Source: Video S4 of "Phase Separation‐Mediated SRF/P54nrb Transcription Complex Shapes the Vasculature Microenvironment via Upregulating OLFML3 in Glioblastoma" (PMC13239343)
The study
The authors examine the transcription factor SRF and its partner protein P54nrb in glioblastoma, using patient data, cultured cells, purified proteins and mouse tumours. Part of the work follows fluorescently tagged SRF and P54nrb in live cells.

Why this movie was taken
It belongs to the live-cell description of tagged SRF. Green is EGFP-SRF, that is, SRF fused to a green fluorescent protein. The cells are probably transfected human 293T cells, although the text does not name the cell line for this recording. It is a single panel, with no second colour and no drug treatment stated. There are 100 frames; the printed clock runs from 0:00:00 to 0:18:52 (about 11 s per frame if evenly spaced), although the paper's figure legend gives 100 min for the tracking. Scale bar 10 µm.

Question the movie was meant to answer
How do the EGFP-SRF puncta behave over time in a living cell?

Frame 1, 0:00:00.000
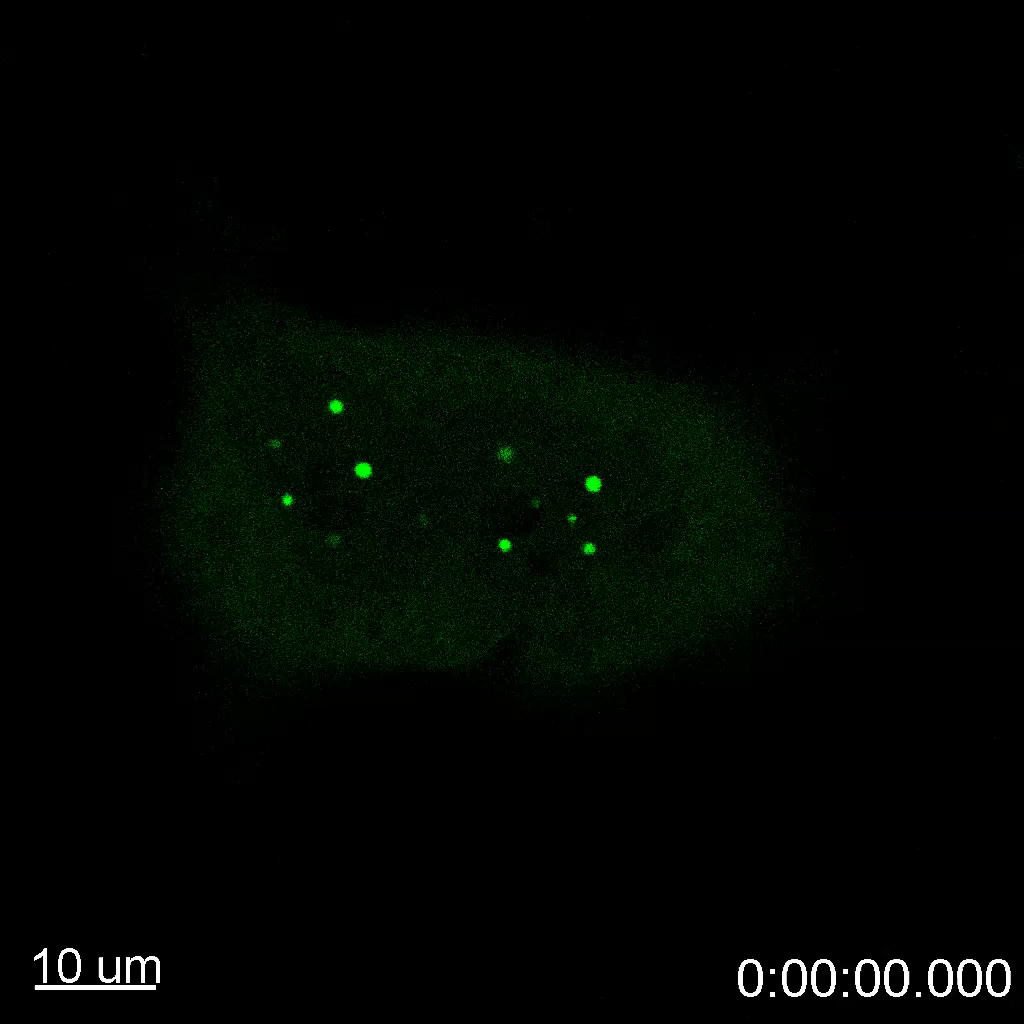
SRF is a transcription factor that binds CArG-box DNA as a dimer. With partners such as the MRTFs and TCFs, it switches on growth-response and cytoskeletal genes. P54nrb (NONO), the partner studied here, is an RNA- and DNA-binding nuclear protein known from paraspeckles. Many transcription factors have disordered regions whose weak, multivalent contacts can concentrate them into condensates. The recording asks whether EGFP-SRF puncta behave that way, moving, meeting, fusing and relaxing into spheres, or stay as fixed aggregates or chromatin-bound foci.

At the start, EGFP-SRF is already split into two pools: a weak diffuse pool throughout the cell and about a dozen puncta. The puncta lie in a central region where the diffuse pool is about a third weaker than around it. This is probably nuclear: it holds darker patches, as nucleoli would make by excluding the protein. It is roughly 37 µm long and seems to have two lobes, each with its own patches and puncta, so it is either two touching nuclei or one deeply indented nucleus; there is no DNA marker. SRF is normally mostly nuclear, so the brighter diffuse signal outside may reflect overexpression, which could also promote puncta formation.

The bright puncta are round, as surface tension would make a liquid droplet, but a single frame cannot establish fluidity. The largest look 1.3 µm across, yet their centres are saturated on the display, so they are probably smaller and modest changes in their SRF content would be hidden. The fainter ones may hold less SRF or lie out of focus.

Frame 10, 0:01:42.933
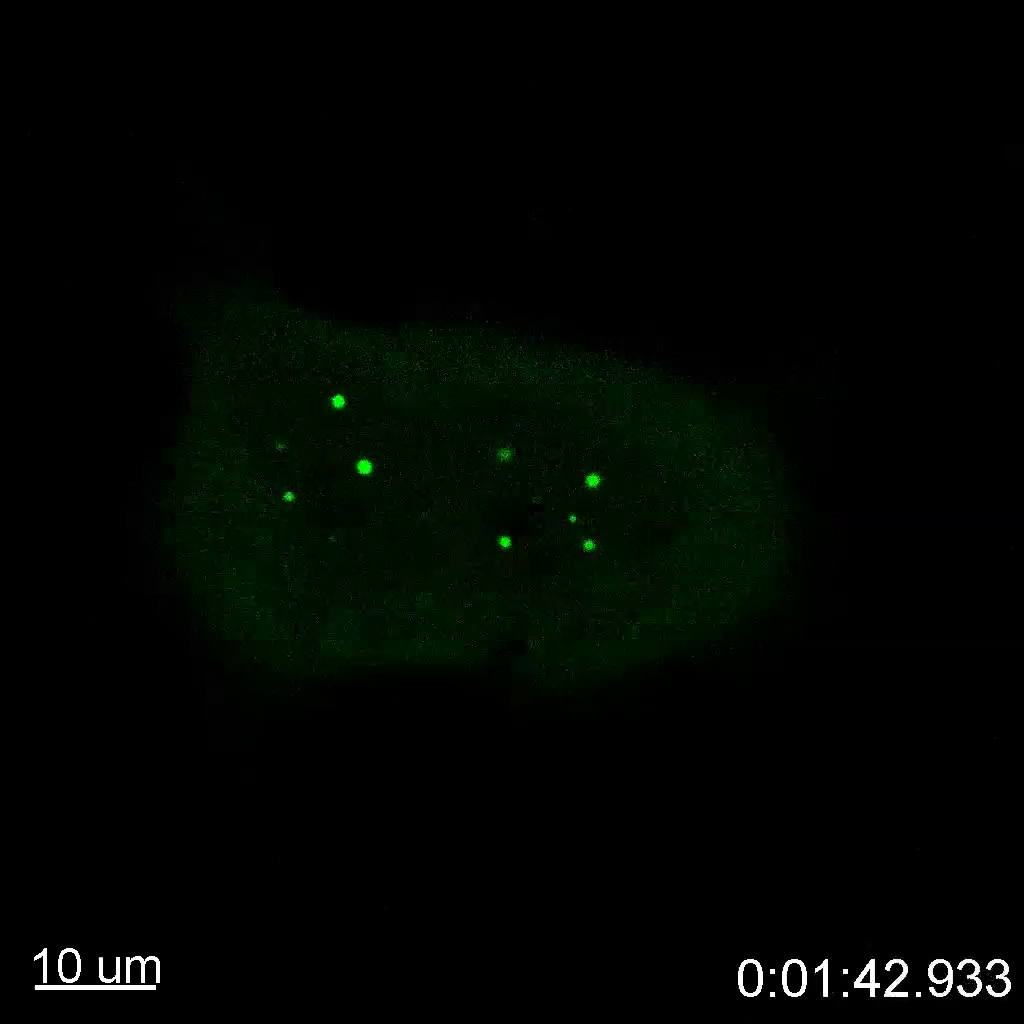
The SRF puncta persist as separate bodies and hold nearly the same arrangement for 103 s, with no fusion or splitting. Most of the bright ones shift about 0.3 µm in a common direction, so much of that displacement probably comes from the nucleus, cell or stage moving. One faint punctum near the nuclear margin moves differently, by about 0.5 µm, but its blurred outline makes that uncertain. Such restricted motion fits droplets caged by surrounding chromatin, as described for other nuclear condensates, but it fits solid aggregates or DNA-anchored foci equally well. Without contact between puncta, fluidity remains untested.

The weakest puncta fade to near or below detection, and one of the two largest loses about a fifth of its signal, while most other bright ones hold theirs. SRF could be leaving these puncta for the diffuse pool, but that pool shows no matching gain. It shows no loss either, so general bleaching is unlikely; a small shift in depth is at least as likely, and this is not yet evidence of dissolution.

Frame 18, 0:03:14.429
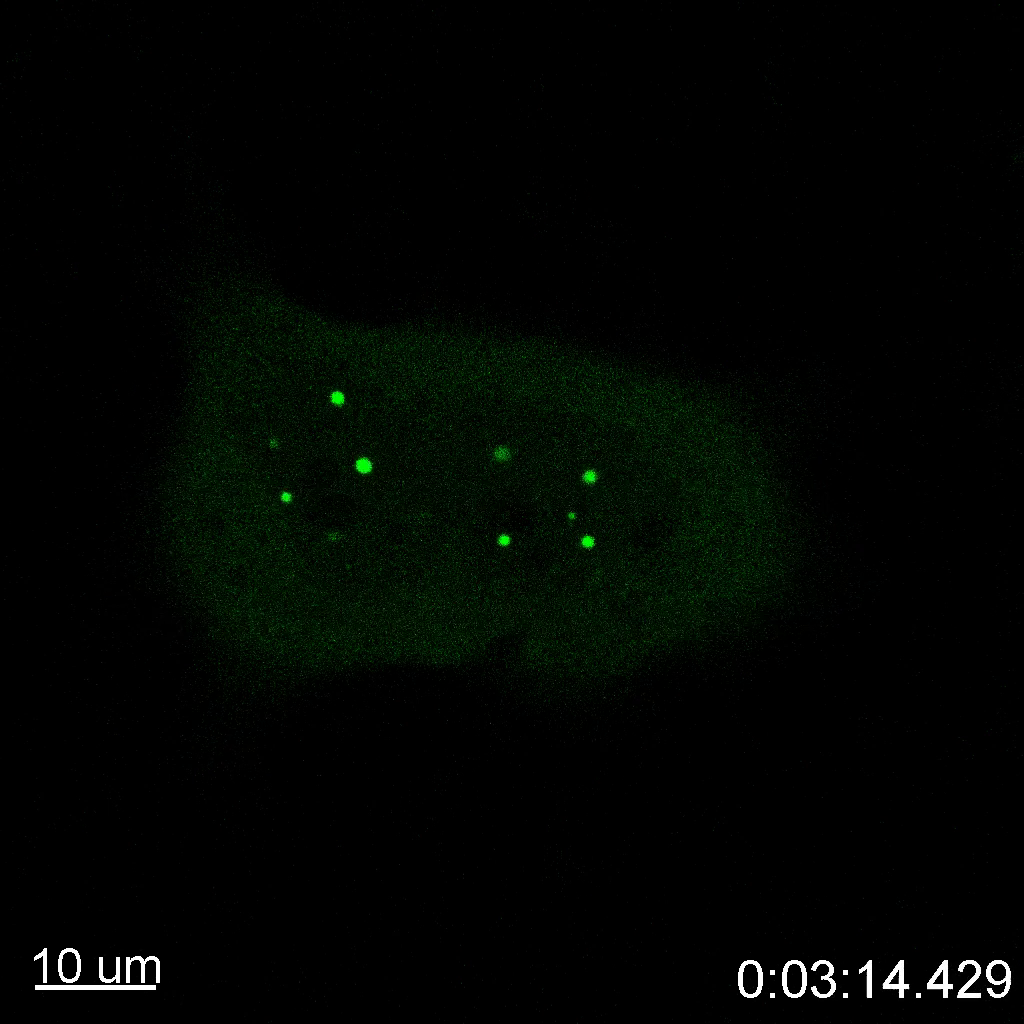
The SRF puncta stay separate and confined for another 90 s, with no fusion or splitting, but two of them change in opposite directions. The large punctum that had begun to dim loses about another fifth of its signal, while a bright one about 5 µm away, the brighter member of a close pair, gains about a fifth. Transfer of SRF from one to the other could do this, but the flow would run from the larger to the smaller, opposite to droplet coarsening. A slight tilt that brings one into the optical section as the other leaves it is likelier. The tiny member of the pair keeps its place about 2.5 µm from its neighbour.

Most puncta shift only 0.1 to 0.4 µm, largely in a shared direction, so they still seem held in place, probably by surrounding chromatin or by direct anchoring. The faint punctum near the presumed nuclear margin again moves farthest, about 0.6 µm outward and mostly in the last half minute. This strengthens the case that it is less constrained than the others, though mobility does not show that it is liquid.

A very weak punctum beside a presumed nucleolus, nearly lost earlier, is visible again in the same place, which favours focus or image quality over dissolution. Another, beside a nucleolus in the other lobe, keeps fading and is barely detectable.

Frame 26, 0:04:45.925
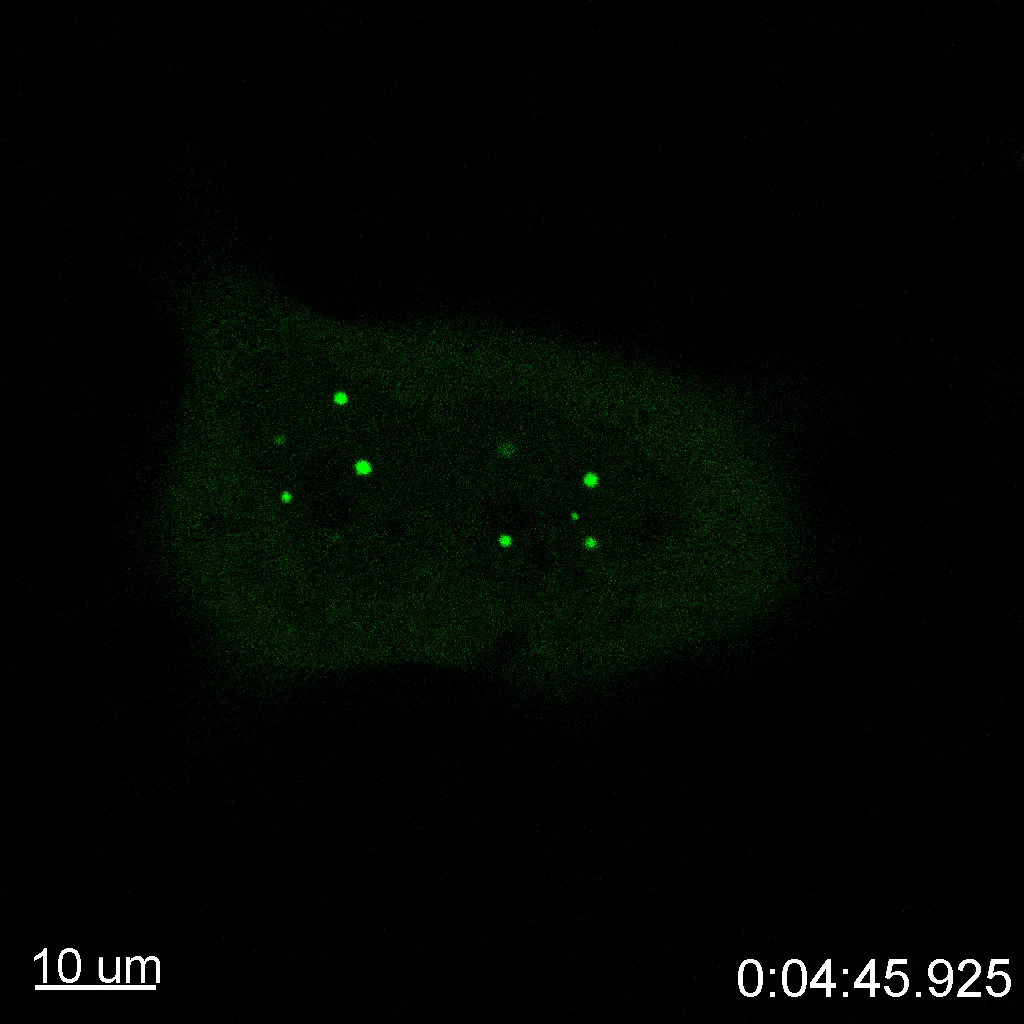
The SRF puncta remain separate and confined for another 91 s, with no fusion or splitting. Most bright ones shift only 0.1 to 0.3 µm, and the close pair stays about 2.5 µm apart. The two fainter, more diffuse puncta move farther, about 0.5 µm, so looser confinement may not be unique to one punctum, although their blurred outlines limit precision.

The two bright puncta that had changed in opposite directions now swap: the larger regains signal while the one 5 µm away dims, and a central faint one weakens. The faint punctum near the nuclear margin brightens abruptly at about 4:00 and stays roughly twice as bright as before, apart from a single dim frame. Uniform bleaching cannot explain gains, and a simple transfer of SRF from small to large droplets is unlikely because the tiniest member of the close pair persists. A swap that reverses is what gentle rocking of the nucleus through a thin optical section would produce; local SRF exchange remains possible.

The very weak punctum beside the presumed nucleolus flickers but is still there, so nothing shows it dissolving.

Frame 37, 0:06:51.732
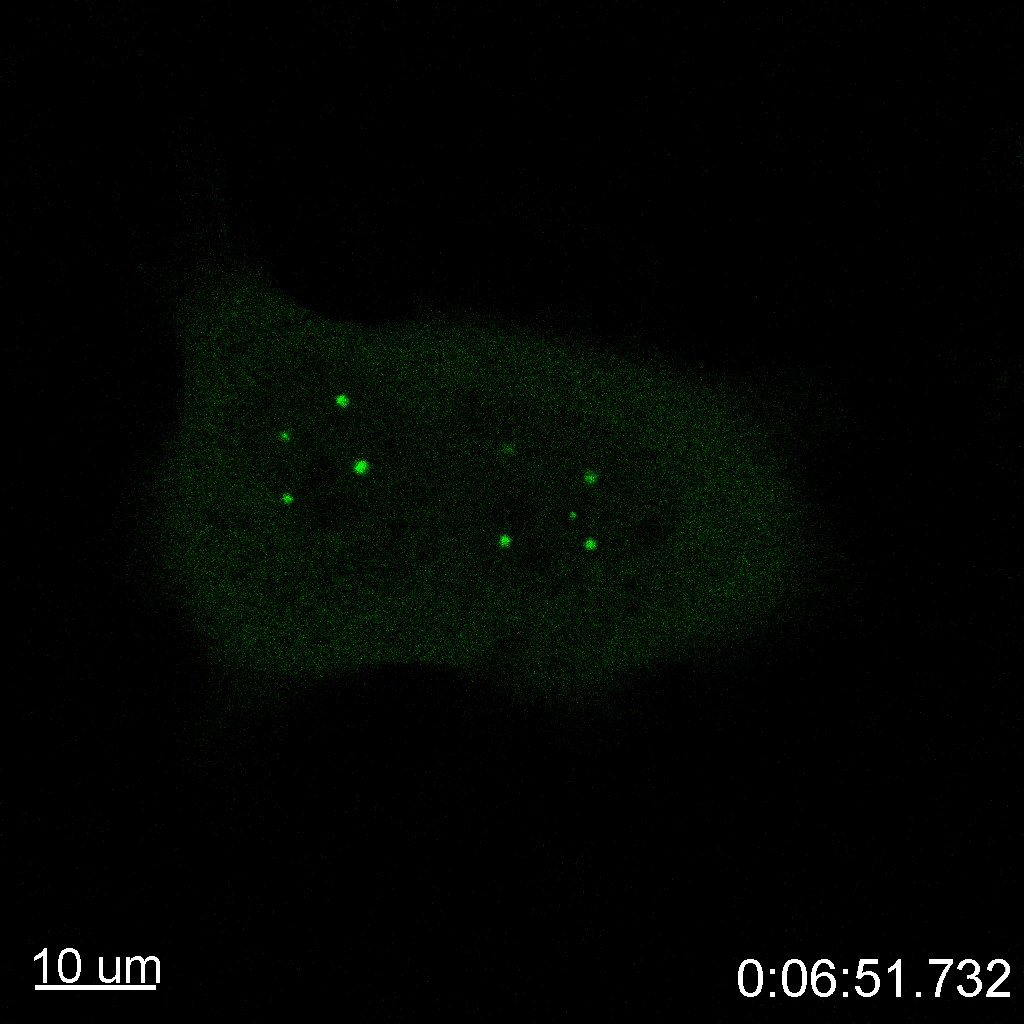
The SRF puncta still do not meet, fuse or split over another 126 s. Most stay within 0.1 to 0.3 µm of their places, as expected for bodies held by chromatin or anchored to it. The faint punctum near the presumed nuclear margin again moves farthest, about 0.5 µm, now toward the neighbouring bright puncta. It also looks more compact, so its earlier blur was probably partly a matter of depth.

The large punctum next to the close pair dims progressively to about a third of its signal. The brighter member of the pair, about 5 µm from it, holds until about 5:55 and then loses about a quarter; its tiny partner persists but weakens too, so no neighbour gains what the large one loses. Other bright puncta in both lobes decline gradually from about 5:10 and drop more sharply at about 6:40, and the very weak punctum beside a nucleolus fades to near detection from about 5:40. Released SRF could do this, but the diffuse signal rises by no more than a few per cent, and the dark notch at the cell margin also fades over the interval. A shift in focal depth is therefore more likely. Dissolution is not established, and without contact fluidity remains untested.

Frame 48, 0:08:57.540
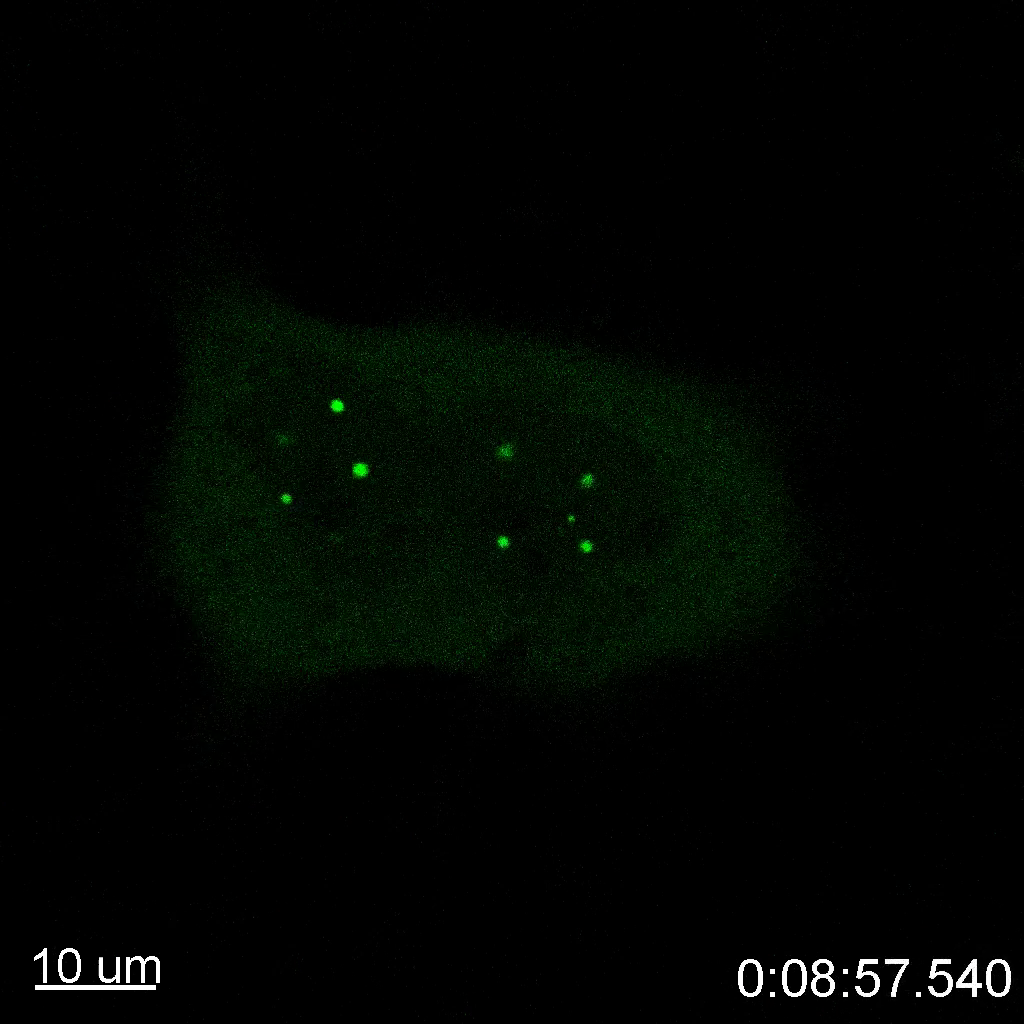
The SRF puncta remain separate and hold their arrangement for another 126 s, without fusion or splitting. Most move only 0.1 to 0.4 µm, and the close pair keeps its spacing. One bright punctum drifts farthest, about 0.6 µm, away from the nearest cell edge. That edge also seems to draw inward slightly, so a small movement of the cell or nucleus may carry the puncta with it.

The bright puncta stay dim together for about a minute and a half, then most regain signal, largely in the last 23 s, as the dark notch at the cell margin partly returns. The brighter member of the close pair nearly doubles in that time. A joint loss and recovery across both lobes supports a focus shift rather than dissolution. The large punctum next to the close pair does not join the recovery and stays near a third of its starting signal, so it has either left the section more deeply or lost SRF.

The faint punctum near the presumed nuclear margin fades gradually into a diffuse patch, while the faint central one brightens unevenly to about double. Individual puncta are probably moving in and out of the optical section, as nuclear tilt could produce. Local SRF loss and gain remain possible, but fluidity is still untested.

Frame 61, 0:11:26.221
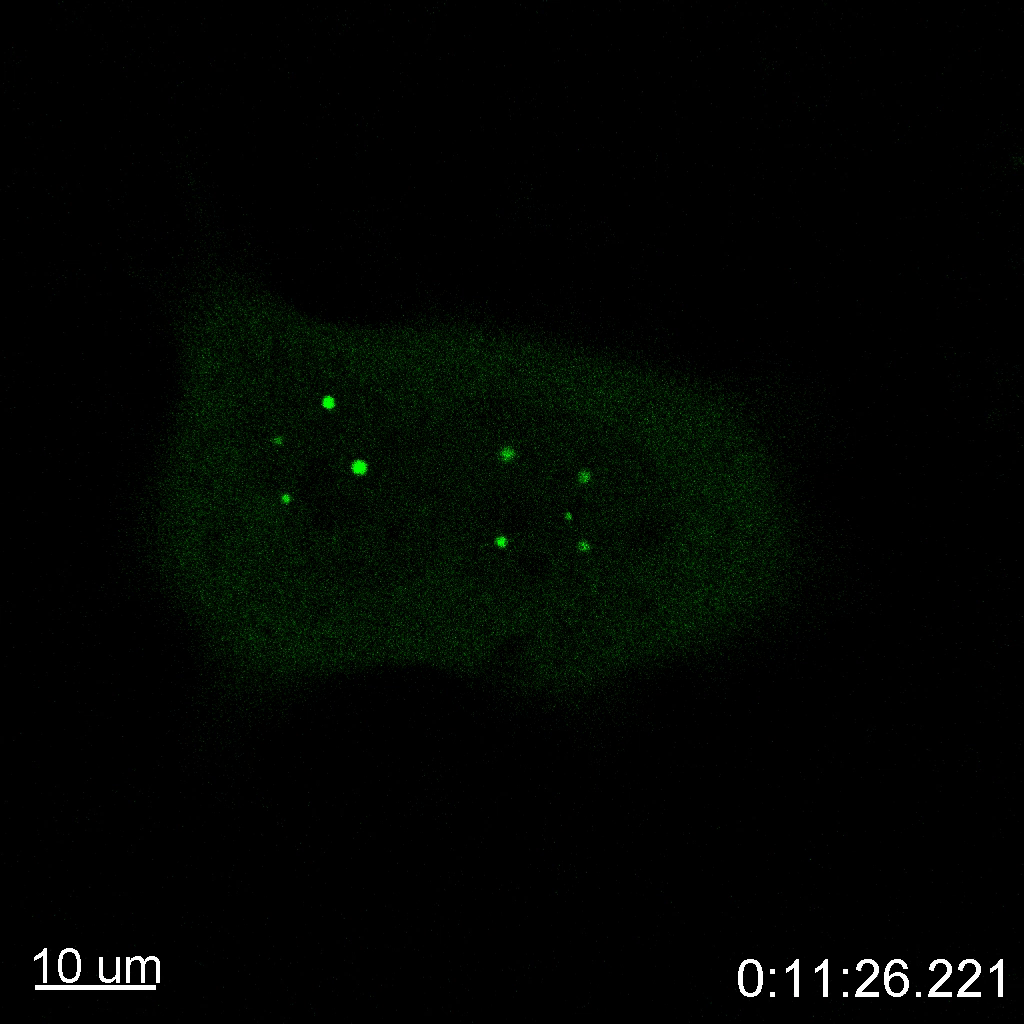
The SRF puncta stay separate, again without fusion or splitting, but part of their arrangement is now shearing slowly. The bright punctum nearest the cell margin drifts steadily outward by about 0.8 µm, and the faint one near the presumed nuclear margin goes the same way by about 0.5 µm, staying about 5.2 µm from it. Their two neighbours barely move. Shared motion suggests these two ride on one patch of moving chromatin, which shifts coherently over micrometres in other nuclei (PMC9225503), or that the nucleus deforms or tilts locally. This weakens the earlier idea that the faint punctum is individually less constrained.

The brighter member of the close pair fades progressively over the last 100 s or so, without its tiny neighbour growing. The central faint punctum, in the same lobe, keeps gaining and now carries more signal than at the start, while the largest punctum in the other lobe holds or slightly gains. Tilt out of the optical section could produce this pattern, with one punctum leaving as another enters; SRF loss from one and recruitment to the other remain possible, while direct transfer to the tiny neighbour is unlikely.

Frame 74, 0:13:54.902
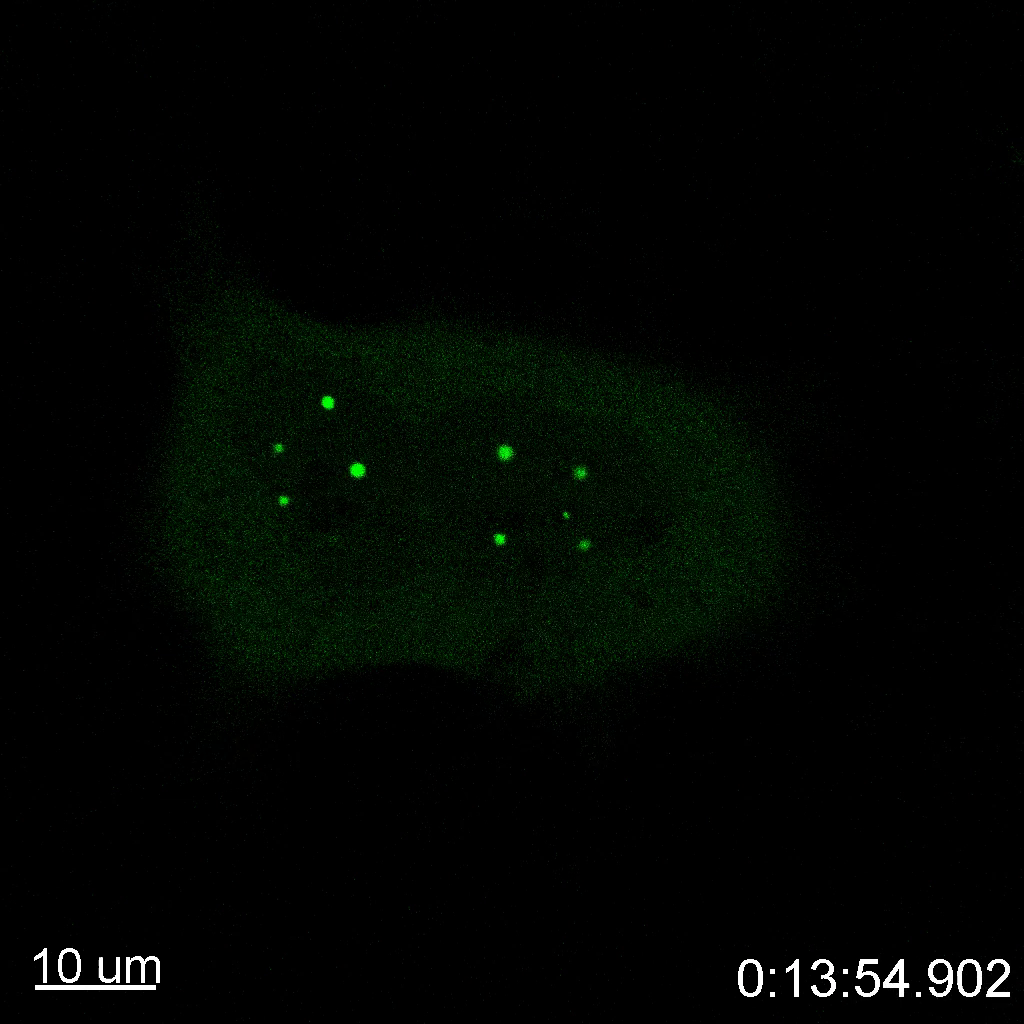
The SRF puncta remain separate for another 149 s, with no fusion or splitting, and most stay within about 0.3 µm of their places. The faint punctum near the presumed nuclear margin again moves farthest, about 0.6 µm, but now back toward its inner neighbours, while the bright one that accompanied it outward stays still. Their spacing widens from about 5.2 to 5.5 µm, so the earlier suggestion that both ride on one patch of chromatin is weakened, and looser individual confinement becomes plausible again. In the other lobe, the large punctum that had dimmed drifts about 0.5 µm toward the central one.

The moving faint punctum flickers without a clear trend until the last 20 s or so, when it brightens and becomes more compact. The central one continues its slow rise, passing well above its starting signal, and a one-frame surge at the end exaggerates it. Neither gain comes with fusion or clear loss from a neighbour. A rise spread over about seven minutes fits slow movement into the optical section, but it would also fit gradual SRF recruitment from the diffuse pool, and one plane cannot separate the two. The dimmed member of the close pair does not recover, yet its tiny neighbour persists without growing, again giving no sign of coarsening.

